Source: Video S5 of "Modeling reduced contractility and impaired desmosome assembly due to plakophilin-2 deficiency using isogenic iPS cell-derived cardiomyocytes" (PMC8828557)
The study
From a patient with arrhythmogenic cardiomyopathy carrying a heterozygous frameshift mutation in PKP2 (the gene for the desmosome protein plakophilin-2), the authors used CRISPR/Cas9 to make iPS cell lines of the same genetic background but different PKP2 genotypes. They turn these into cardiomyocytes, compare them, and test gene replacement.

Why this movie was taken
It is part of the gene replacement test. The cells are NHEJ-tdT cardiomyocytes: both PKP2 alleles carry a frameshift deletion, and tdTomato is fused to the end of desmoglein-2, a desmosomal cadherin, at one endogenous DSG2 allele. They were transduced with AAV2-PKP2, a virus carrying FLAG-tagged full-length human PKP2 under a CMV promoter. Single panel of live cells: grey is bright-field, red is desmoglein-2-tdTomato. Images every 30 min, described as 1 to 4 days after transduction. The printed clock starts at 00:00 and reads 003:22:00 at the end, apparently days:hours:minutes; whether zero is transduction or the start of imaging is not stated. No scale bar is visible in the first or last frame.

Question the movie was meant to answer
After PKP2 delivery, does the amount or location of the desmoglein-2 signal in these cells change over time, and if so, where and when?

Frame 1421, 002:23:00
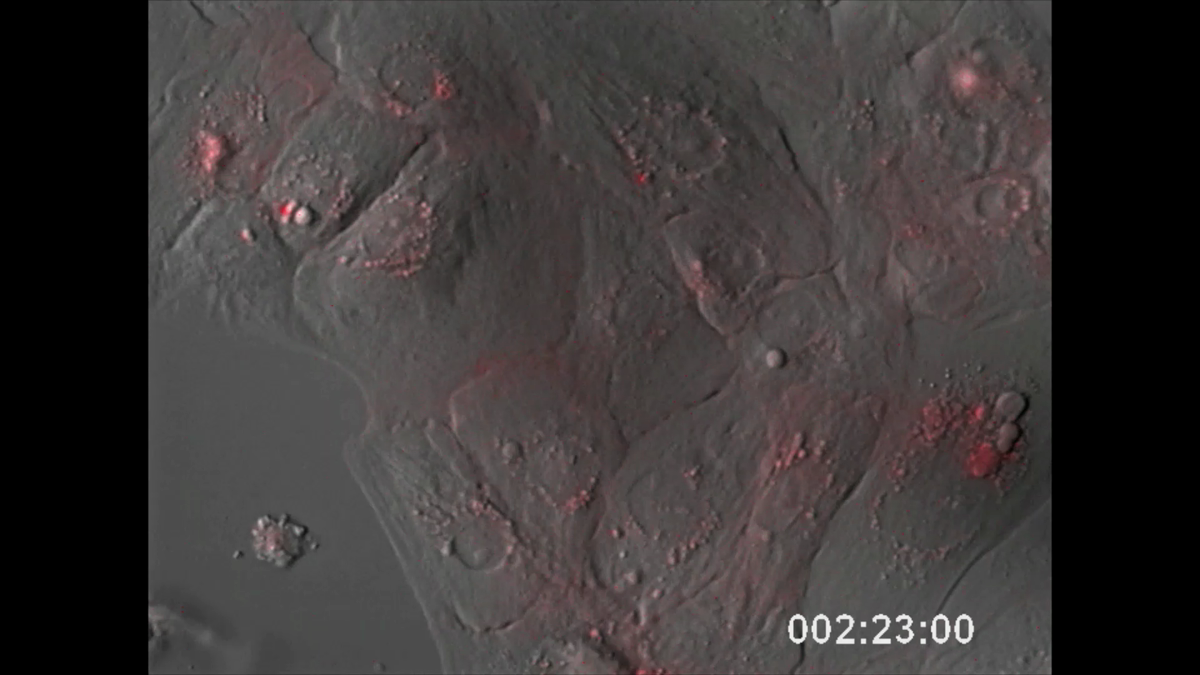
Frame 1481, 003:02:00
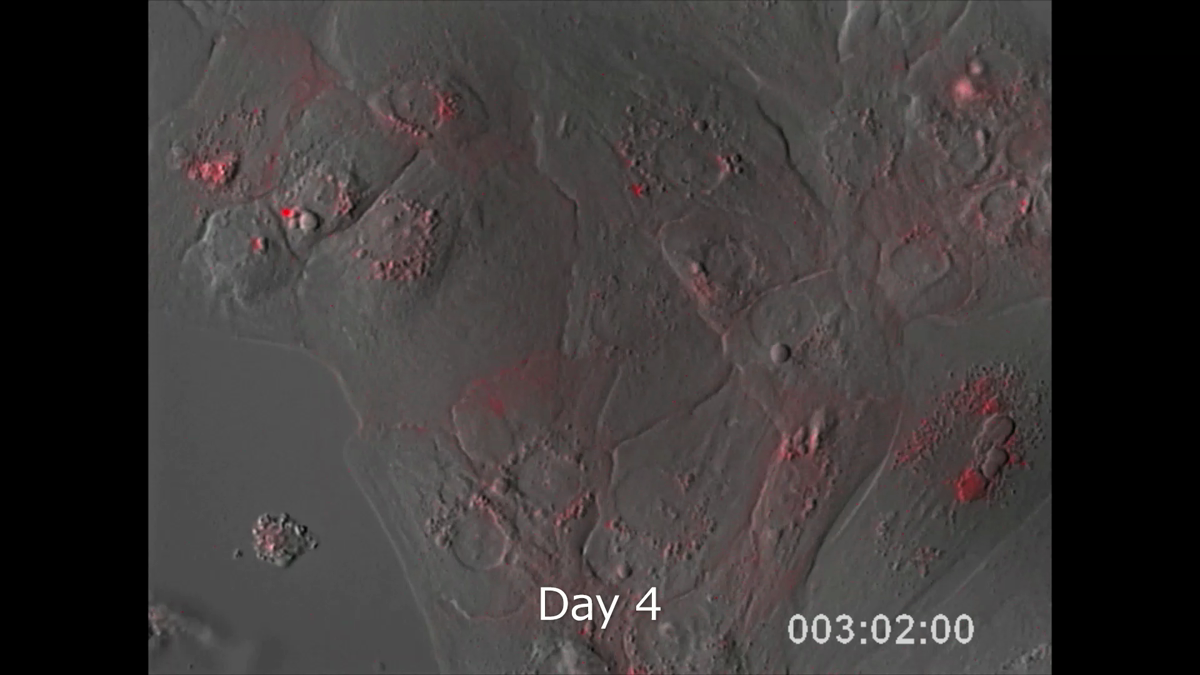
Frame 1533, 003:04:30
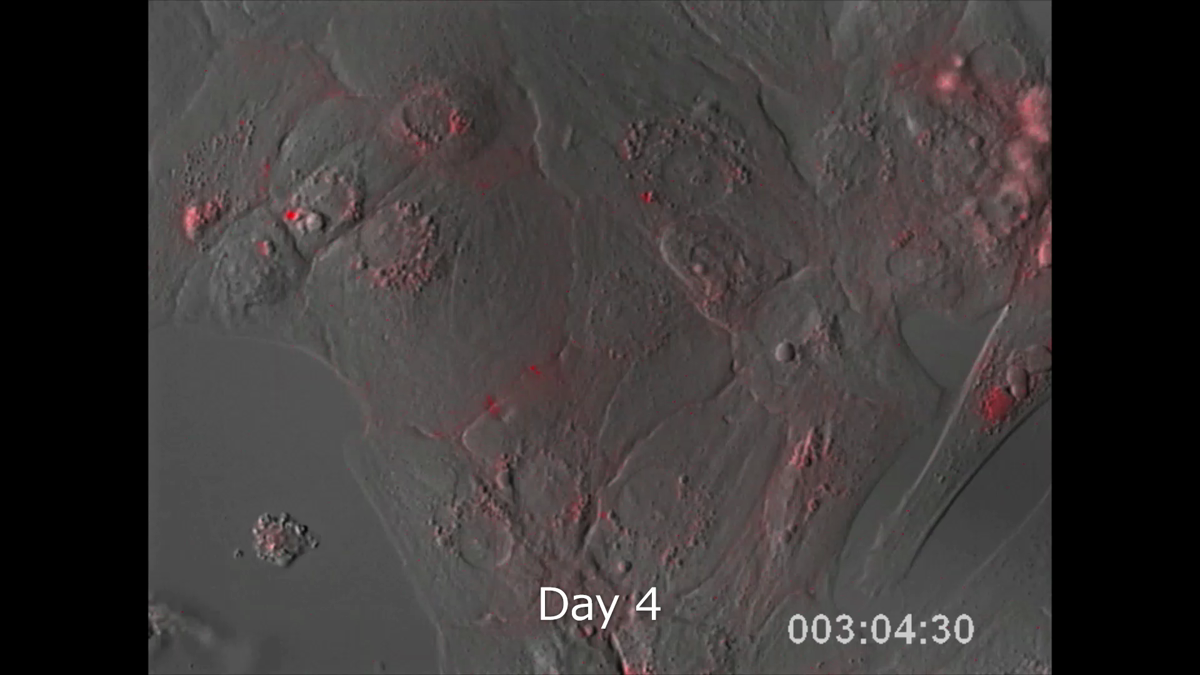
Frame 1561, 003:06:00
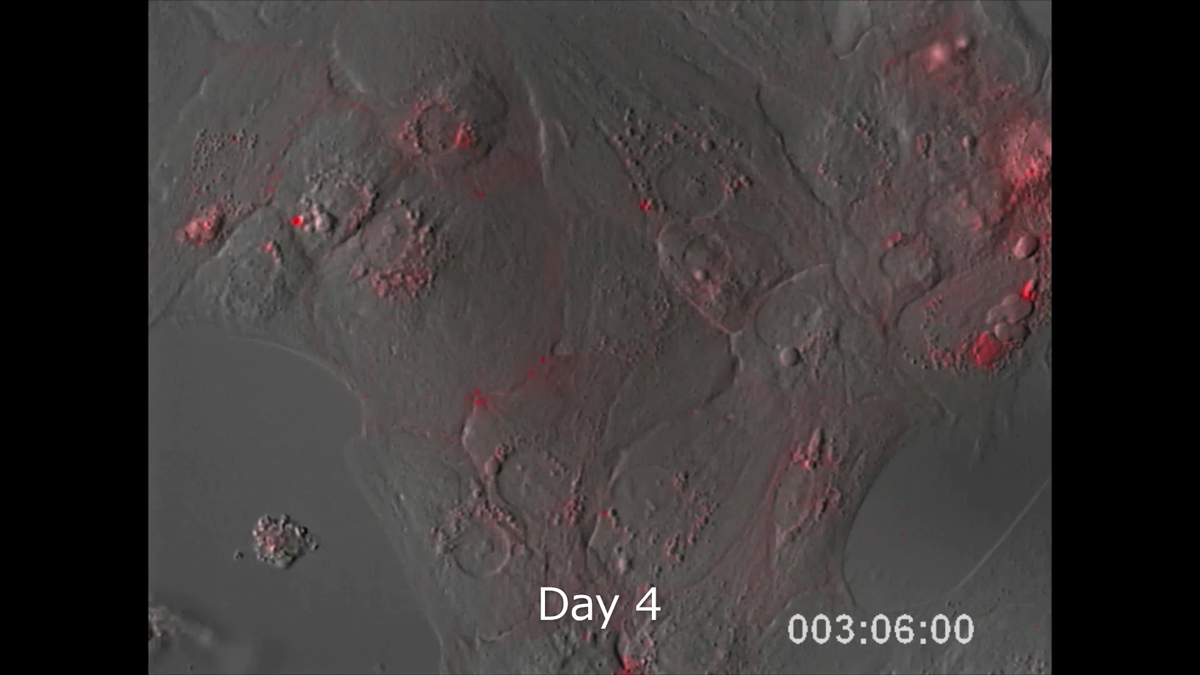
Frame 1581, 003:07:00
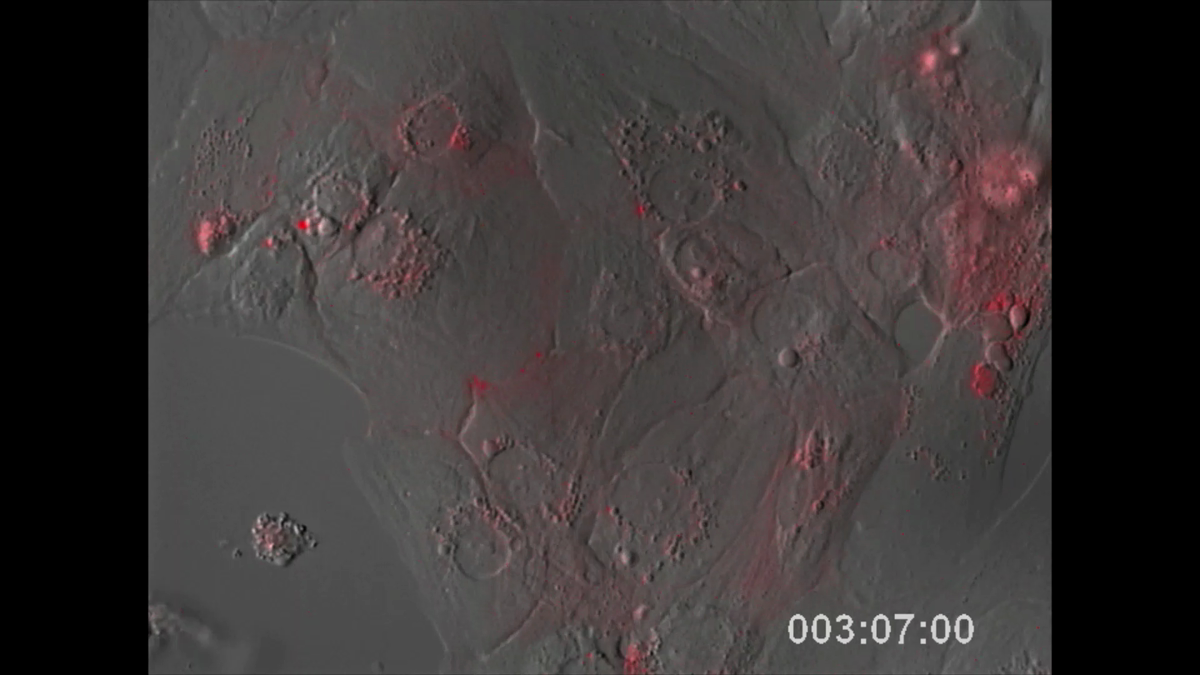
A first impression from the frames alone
A diffuse desmoglein-2 band condenses into a beaded line that lasts about 14 hours. Seen: a broad tdTomato haze is present by about 002:21:30. It thins into a beaded trace from about 003:08:00, and the beads follow the curved border to the end. They brighten late, while nearby perinuclear granules hardly change. The trace also returned at once after the blurred 003:12:30 frame. Inference: cadherin already present is being gathered and held at apposed membranes, a step separate from the earlier rise in amount. This is the most junction-like event in the movie. A narrowing membrane overlap could look the same, and plakophilin-2 is not shown.

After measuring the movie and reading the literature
Cell-adhesion haze sharpens into beads along border
At one cell border (1 event, 1 movie) in mutant heart cells given a working plakophilin-2 gene, a red haze of the adhesion protein desmoglein-2 gives way at about 81 hours to a row of dots that later brightens; the paper's Figure 6F already shows this same border.

The tests that would settle this cannot be run here: no desmoplakin or FLAG stain at this border, no bleaching, no fluorescence time-lapse of untreated or EGFP-virus cells. What follows concerns 1 border in 1 movie.

Heart muscle cells lacking plakophilin-2 were given the gene back, and the question is how desmoglein-2, a desmosomal cadherin, settles at a cell border. The first reader saw a diffuse band condense into beads, and the pixels confirm it. From about 60 h the left-hand cell carries a one-sided red haze next to its oval neighbour. A few dots exist low on the border by 75-78 h. At 81 h a row appears along the rest: bead signal rises about 3.5-fold in one 30-min step and line width falls from about 26 to 9-14 px. The row lasts to the end, 13 h, recovering over two images after the blurred one. From 87 h the beads brighten, the largest rise among 150 tiles, while granules next door do not. The row shortens from about 126 to 91 px.

The step may be sharper than the biology. One of six comparison regions also jumped 2.3-fold at 81 h, then partly fell back; five barely changed. A small focus shift could have helped, though it cannot explain the hours-long one-sided haze or the later brightening.

Is existing cadherin gathered? Red within ±18 px is nearly flat across the switch while the bead share goes from 3% to 25%, which favours redistribution. But a defocused image also keeps its sum and loses its beads, and a wider box loses half its red, so much of the haze was not captured. Later the local sum rises about 30%, so protein also arrives. 'Gathered and held' is partly supported. The oval cell's re-spreading into a sharp ridge at the same time probably clears haze and may trigger clustering; cause is untested.

The source paper shows this event. Figure 6F boxes this border: haze on Day 3, the same dots on Day 4, and the text calls it gradual assembly. Figure S6B shows the diffuse-to-junctional change with PKP2 against EGFP virus in fixed cells, so plakophilin-2 dependence rests there, not on this movie. Border clustering, closer spacing and fusion of desmosomes are known from keratinocytes, and diffuse-to-punctate Dsg2 from A-431 cells. What is left as new is a time course and intensity budget for one border.

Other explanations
1. Narrowing of a membrane overlap or a steeper contact face explains the loss of haze (about 0.2 alone; likely contributes). For: the oval cell's top rises from y about 110 to 65 and its edge becomes a sharp ridge at 81-83 h, together with the beading; half the wider haze disappears. Against: alone it would give a continuous line rather than separated dots whose share keeps rising.

2. Focus change (about 0.1 as the whole explanation; plausible as part of the abrupt timing). For: 1 of 6 comparison regions also jumps 2.3-fold at 81 h; at the blurred 84.5 h image the sum stays at 20,675 (21,480 before) while bead signal falls to a third, so constant sum with rising peak does not exclude focus. Against: five of six regions change at most 1.22-fold; bright-field sharpness shows no jump at 81 h; the haze is one-sided and lasts hours; 13 h of persistence and late brightening.

3. Granules or vesicles lined up along the edge (about 0.1). For: the left cell's granules reach the lower border. Against: the brightest beads have no matching bright-field granule.

4. Video gain or display change: rejected for 81 h (whole-field red 6.74 to 6.80).

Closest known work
Nearest: PMC8828557, the source (passages and figures opened). Same border, same before and after images; left over is only the time course and intensity budget of 1 border.

PMC7010626 (passages opened): live HaCaT keratinocytes; Dsg2, Dsc2 and desmoplakin clusters appear at cell borders in minutes, then desmosomes become more closely spaced and fuse as keratin bundles merge. Same clustering and spacing; differs in cell type, keratin and no PKP2 rescue.

PMC10993919 (passages opened): after calcium restoration Dsg2 goes from very few border puncta to puncta from 2 h in A-431 cells. Same diffuse-to-punctate assembly; different trigger and cell.

PMC3907498 (passages opened): Dsg3 assembly depends on membrane rafts; related mechanism, other cadherin.

PMC11041734 (passages opened): AAV-PKP2 in heterozygous PKP2 iPSC cardiomyocytes restores JUP and DSP while DSG2 amount is unaffected in 2D culture; no live imaging in the passages read.

PMC6119192 (abstract only): endothelial junction-based lamellipodia with broad VE-cadherin and merging junctions; an analogue of the overlap rival.

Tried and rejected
Global red gain or spliced frames: no whole-field step at 80.5-81 h. Stage drift: debris within about 1.5 px between the checked times, 60-94 h. Focus: tested in 6 comparison regions; came out mixed, with 1 of 6 jumping alongside the border, so the abruptness claim was narrowed. Other borders: no second clear row found. Other movies: no fluorescence. Proving bead merging: identity ambiguous at 30 min. Constant sum as proof of gathering: rejected as decisive. Right-shifted control band: contaminated by the red vacuole after about 87 h; the fixed border box at 60-66 h (13,124) also contains other bright objects and is not used.

